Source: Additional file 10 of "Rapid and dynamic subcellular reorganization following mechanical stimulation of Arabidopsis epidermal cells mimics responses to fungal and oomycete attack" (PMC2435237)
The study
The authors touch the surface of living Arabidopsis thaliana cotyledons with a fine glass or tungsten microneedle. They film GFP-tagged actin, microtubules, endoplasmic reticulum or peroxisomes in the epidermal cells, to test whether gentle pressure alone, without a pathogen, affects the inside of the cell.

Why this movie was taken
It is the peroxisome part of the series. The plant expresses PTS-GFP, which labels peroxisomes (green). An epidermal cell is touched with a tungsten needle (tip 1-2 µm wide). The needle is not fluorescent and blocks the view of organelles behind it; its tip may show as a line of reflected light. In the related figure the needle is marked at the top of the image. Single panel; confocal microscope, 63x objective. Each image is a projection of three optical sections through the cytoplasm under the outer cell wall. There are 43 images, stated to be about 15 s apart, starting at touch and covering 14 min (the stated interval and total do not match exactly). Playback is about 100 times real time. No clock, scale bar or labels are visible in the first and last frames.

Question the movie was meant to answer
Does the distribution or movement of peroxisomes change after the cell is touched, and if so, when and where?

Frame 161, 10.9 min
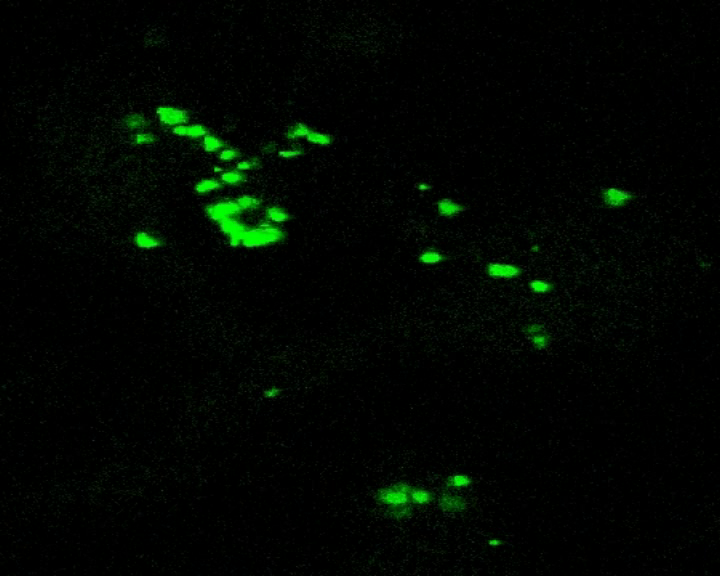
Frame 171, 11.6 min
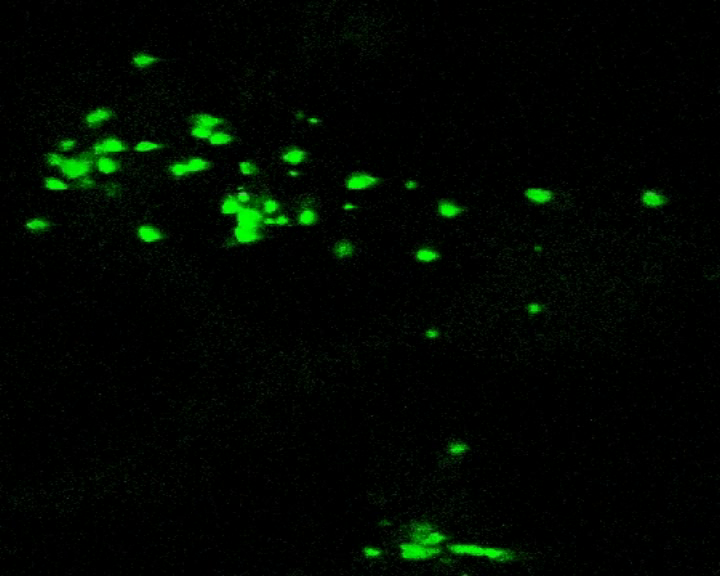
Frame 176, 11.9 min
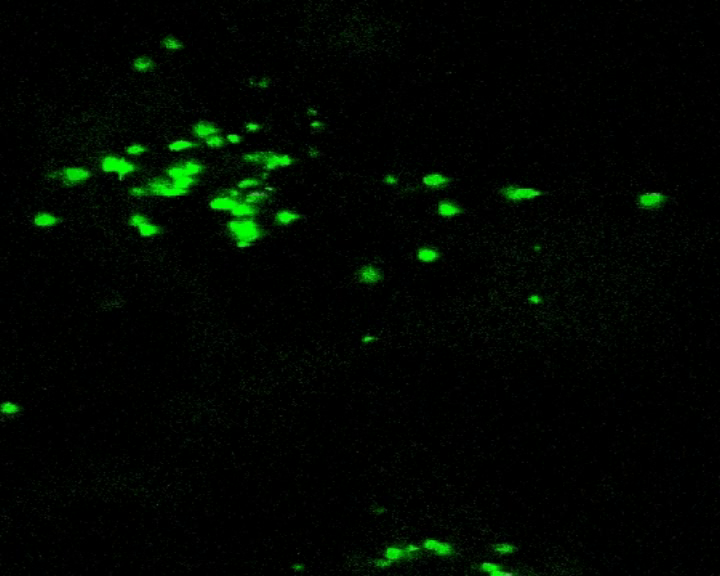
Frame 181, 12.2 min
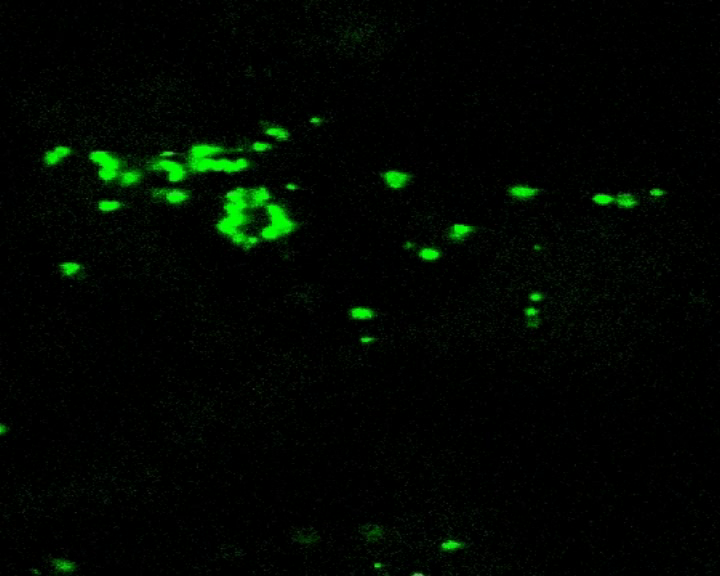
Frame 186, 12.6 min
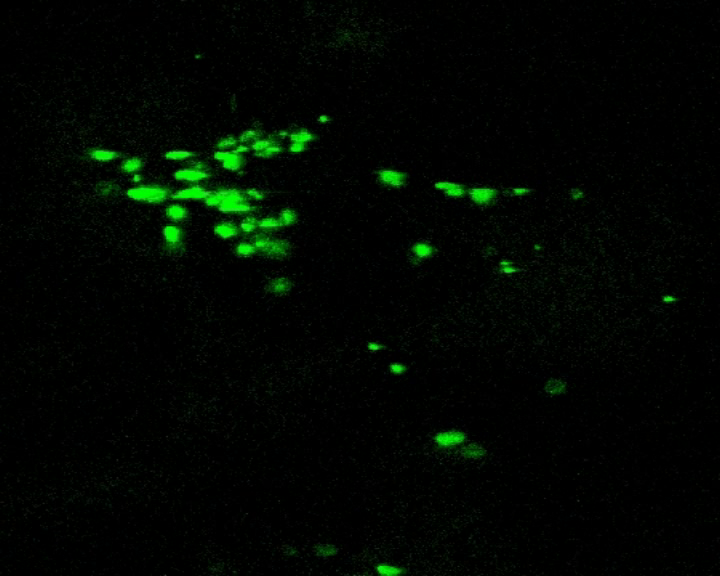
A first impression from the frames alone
The hole in the peroxisome ring falls close to where the needle tip was last seen, then fills in as a similar streak appears farther back along the needle. The notes left open whether the ring was chance packing. By eye on the contact sheets, the dark centre of the curved core at 10.9 min and of the full ring at 12.2 min lies about one peroxisome width from the lower end of the early streak (3 to 7 min). At 12.6 min small peroxisomes cover that centre, and a faint streak is visible well above the crowd. At 12.9 min a line of faint dots lies just above the old tip position. One reading is that peroxisomes packed around the pressed spot, or were hidden behind the opaque tip, until the tip lifted or slipped back between about 12.4 and 12.6 min. If so, the last 1.5 min may show a released contact in which the accumulation survives while losing its ring. The 11.6 min core had no clear hole, so the link is not constant. The overlap is seen; needle movement is inference.

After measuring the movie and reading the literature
Peroxisome ring near needle; no sign of lift-off
In one leaf cell, peroxisomes crowding under a needle left a small dark gap near where the tip was last seen in 4 of 12 late images, but the gap closes and reopens, and the movie does not show that the needle was lifted.

When a tungsten needle touches this cotyledon cell, peroxisomes gather at the contact. The first reader asked whether the dark hole in the crowd marks the needle tip, and whether its filling marks the needle being lifted. The test that would decide, a record of the tip in the late images, does not exist, and there is no second peroxisome movie.

The movie contains only 42 images, each shown five times. The large ring is one image, and the step from ring to covered core is one sampling interval.

The first part of the claim holds loosely. The reflected streak settles with its lower end near (250,212). In 4 of 12 late images (31, 33, 37, 39) an enclosed dark hole lies 4-14 px from it, roughly 1-2 µm; in four others (35, 36, 40, 41) bright peroxisomes lie on the spot. Why the gap is there stays open. The holes are nearer the cluster's own centre than the tip in two of the four images, and nearer the tip in the other two. The average of all late images has a dark spot just beside the tip, reference points elsewhere in the core do less well on average, and a crude packing model rarely gives a hole as large as image 37. Chance gaps in a moving crowd remain slightly favoured, with a shadow or exclusion zone close behind.

The second part is not supported. The hole is partly covered in image 38 but is back in image 39, even nearer the old tip. The faint streak in image 38 is small, lies left of the needle's lean, and is seen in one image of 42. The original streak had faded to background by about image 34, before the large ring, although a few later values are higher, probably from neighbouring peroxisomes. Loss of the streak is not evidence of withdrawal either: in the actin movie S3 it disappears late while the dark wedge and focused cables remain.

In favour of some needle change, peroxisomes in the presumed shaft path are brighter in images 38-42 (median 209 against 79) and more of the path is occupied in image 38. But bright ones occur there from image 28, and occupancy falls again in image 39.

In five other movies an opaque needle makes a dark wedge open towards the shaft, not a closed ring.

The paper reports clustering beneath the tip, needle opacity and dispersal after removal, but no peroxisome ring in the passages read; Fig. 7 ends before it.

Verdict: an intermittent gap near the old tip position is seen in one cell; its cause is untested. Release of contact is not supported.

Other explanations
1) Exclusion zone or shadow at the tip (about 40%). For: the counter-evidence just listed; a narrow slot at the top of the image 37 ring near x=250; the paper says tungsten hides what is behind it. Against: rings in images 37 and 39 are essentially closed on the shaft side, whereas needles in 5 of 5 other movies give an open wedge; 4 of 12 late images have bright peroxisomes on the spot.
2) Needle lifted or slipped between images 37 and 38 (about 5%). For: peaks in the assumed shaft sector have median 79 (n=15) in images 23-37 and 209 (n=8) in 38-42; occupancy of that sector rises from 0.28 in image 37 to 0.48 in 38. Against: bright shaft peaks already occur in images 28, 31, 32, 34, 36 and 37; flank peaks are also dim in 24-26; occupancy falls again to 0.12-0.22 in images 39-42; the hole reopens in 39; the upper object is off axis and seen once; dark gaps above the tip remain in 39-40. The cluster persists while the paper reports dispersal on removal, but over minutes, so 1.5 min is not decisive.
3) Earlier needle rise or sideways movement, by about image 34 (15-20%, overlapping with the best explanation). For: streak fading. Against: in S3 (1 movie scored) the streak is lost late while the dark wedge and focused cables stay.
4) Field drift: a peroxisome static over images 27-37 moves 1-2 px and one over images 23-36 about 4-5 px, too little to make or move the ring.

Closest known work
Nearest, opened: PMC2435237 (source). Same movie; peroxisomes gather under the tip, tungsten hides what is behind it, patches disperse on removal. What is left as new is only an intermittent gap in 4 of 12 late images of one cell. Its Fig. 5E,F has microtubules arranged round the contact about 1 h after touch (different marker and time). PMC8137707 (opened, selected passages): PEN2-GFP detected at fungal entry-trial sites; no needle and no peroxisome ring in those passages. PMC9531028 (search abstract only): actin patches and transport to penetration sites. PMC12481158 (search abstract only): organelles at the membrane round a haustorium, a different structure. Six searches gave no paper on a peroxisome ring around a mechanical contact.

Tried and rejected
Random-packing simulation: suggestive only, because blob shape, number and layout were assumed, and its result for the large hole goes against my reading. Shaft-sector occupancy and peak brightness as a needle test: changes late, but not cleanly at image 38; sector position assumed, few peaks. Background maps to find the needle wedge: too dim and confounded with the cell outline. Automatic streak fits after image 16 often merge with the first peroxisome at the tip and were not used. S3 was scored for streak contrast; S4, S5, S6 and S9 were judged by eye from eight frames each. Not possible: a repeat peroxisome movie, a recorded withdrawal, a separate reflection channel.

